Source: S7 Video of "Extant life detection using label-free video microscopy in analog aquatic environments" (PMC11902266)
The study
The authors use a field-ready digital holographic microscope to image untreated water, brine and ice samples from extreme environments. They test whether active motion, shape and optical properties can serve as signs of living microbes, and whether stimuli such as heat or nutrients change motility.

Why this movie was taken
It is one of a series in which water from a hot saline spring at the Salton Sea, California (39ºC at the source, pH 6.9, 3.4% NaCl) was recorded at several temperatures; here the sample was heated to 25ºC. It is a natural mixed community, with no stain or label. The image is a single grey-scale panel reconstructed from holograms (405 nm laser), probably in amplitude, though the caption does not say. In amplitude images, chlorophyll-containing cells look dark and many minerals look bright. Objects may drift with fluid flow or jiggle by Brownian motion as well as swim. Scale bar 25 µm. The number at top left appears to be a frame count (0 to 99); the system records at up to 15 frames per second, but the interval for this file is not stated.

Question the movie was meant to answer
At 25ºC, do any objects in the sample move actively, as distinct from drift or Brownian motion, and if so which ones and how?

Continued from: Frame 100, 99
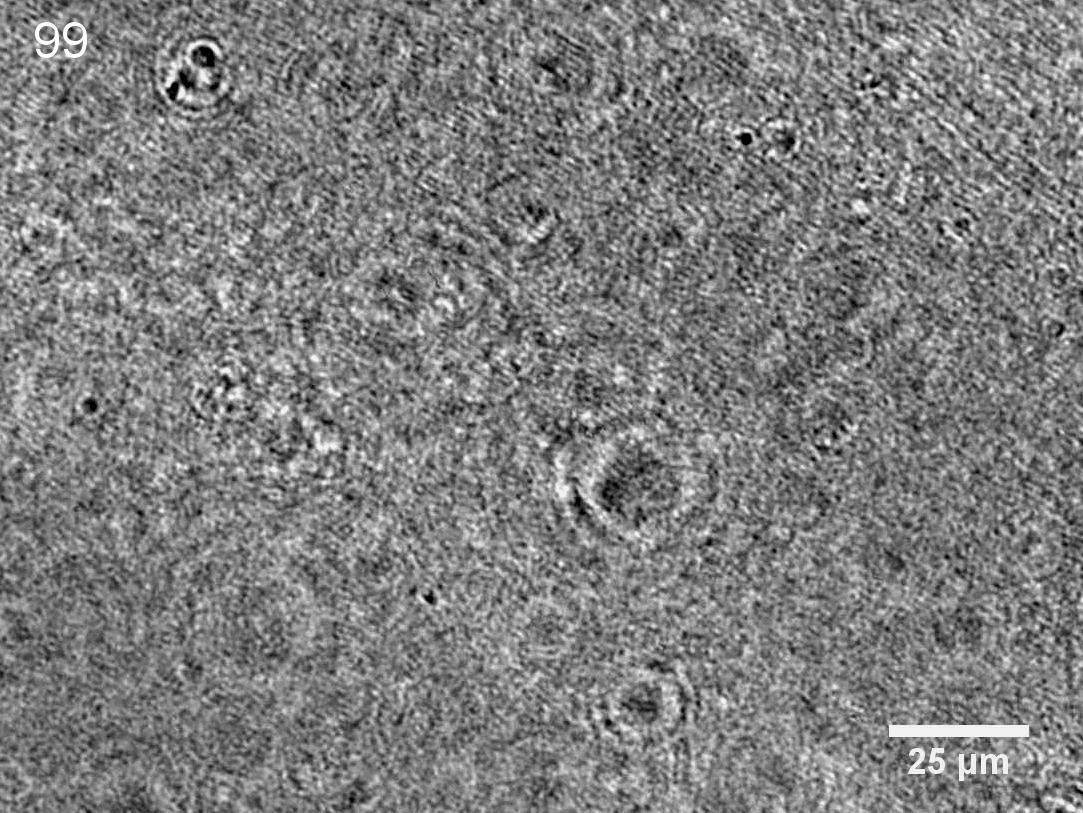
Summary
This warm-spring sample combines passive drift with active swimming. One cell spends energy continuously to swim, while the two dark bodies and other particles are mainly carried by weak flow. The cell turns near count 6, makes a straight run past the larger dark body in projection by 25, nearly reverses at 29 to 30, and curves back across that body's image by 49. It then arcs away, dives through the imaging plane around 57 to 61, flips its sideways course near 75 while still moving the same way in depth, and passes the larger body at a distance before leaving by 99. Its projected path totals roughly 305 µm but ends only about 28 µm from its start, whereas the larger dark body drifts about 19 µm. If each count is 1/15 s, the cell averages about 46 µm/s in projection. Its rings shrink, invert and widen again while those of drifting particles do not, so it also travels in depth, roughly 120 µm in all. Counting that motion, its speed stays near 50 to 65 µm/s even where its sideways motion almost stops near 75. Propulsion is probably flagellar, though no flagellum is visible. The dark bodies may be algae, but neither identity nor physiology is established.

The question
Yes: at 25ºC at least one cell moves actively. It makes long runs, three sharp turns (counts 6, 29 to 30, 75) and gradual bends (42, 51 to 58, 76 to 92), while its neighbours drift only a few micrometres per interval. The first two turns are near-reversals; the third is probably a turn of about 70° in three dimensions that looks like a reversal from above. The frames at 0, 25, 49, 75 and 99 show it crossing the field in changing directions, which neither shared flow nor Brownian motion explains. No other object moved independently at a similar speed. The dark bodies and other particles show no clear swimming, but slow movement, or swimmers far from focus, could be missed. The movie answers the question clearly for this swimmer and partly for the community; it does not reveal the cell's identity or swimming apparatus. The authors report no motility at 22ºC, but in a different field of view, so one swimmer here cannot show that warming switched swimming on.

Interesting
1. The cell combines near-reversals with one smaller sharp turn and gradual bends. Marine bacteria with one flagellum can alternate reversals with flicks (PMC4659942), and a small flagellate might also steer this way. The turns are certain; their true angles depend on an approximate depth scale, and the mechanism is unknown. Faster three-dimensional tracking with flagellar staining could separate backing up from swinging around, and compare speeds before and after turns.

2. Near focus the cell is roughly 3 to 4 µm by 2 µm, its small image changes tilt between counts 62 and 64, and its core sits off-centre at 95. The body may wobble or roll against rotating flagella. Confidence is low to moderate because defocus produces similar changes. High-speed imaging of the focused body could measure a wobble frequency.

3. The cell comes within about 23, 10 and 27 µm of the larger dark body's centre in projection, at 13, 49 and 92. It could sense material released by an alga, but the body's broad rings suggest that it lies probably 100 µm or more from the imaging plane, so at least the close pass at 49 is probably a chance overlap. Confidence in attraction is very low. Refocusing the holograms to get both depths, chlorophyll imaging and comparison with inert beads of similar size would test this.

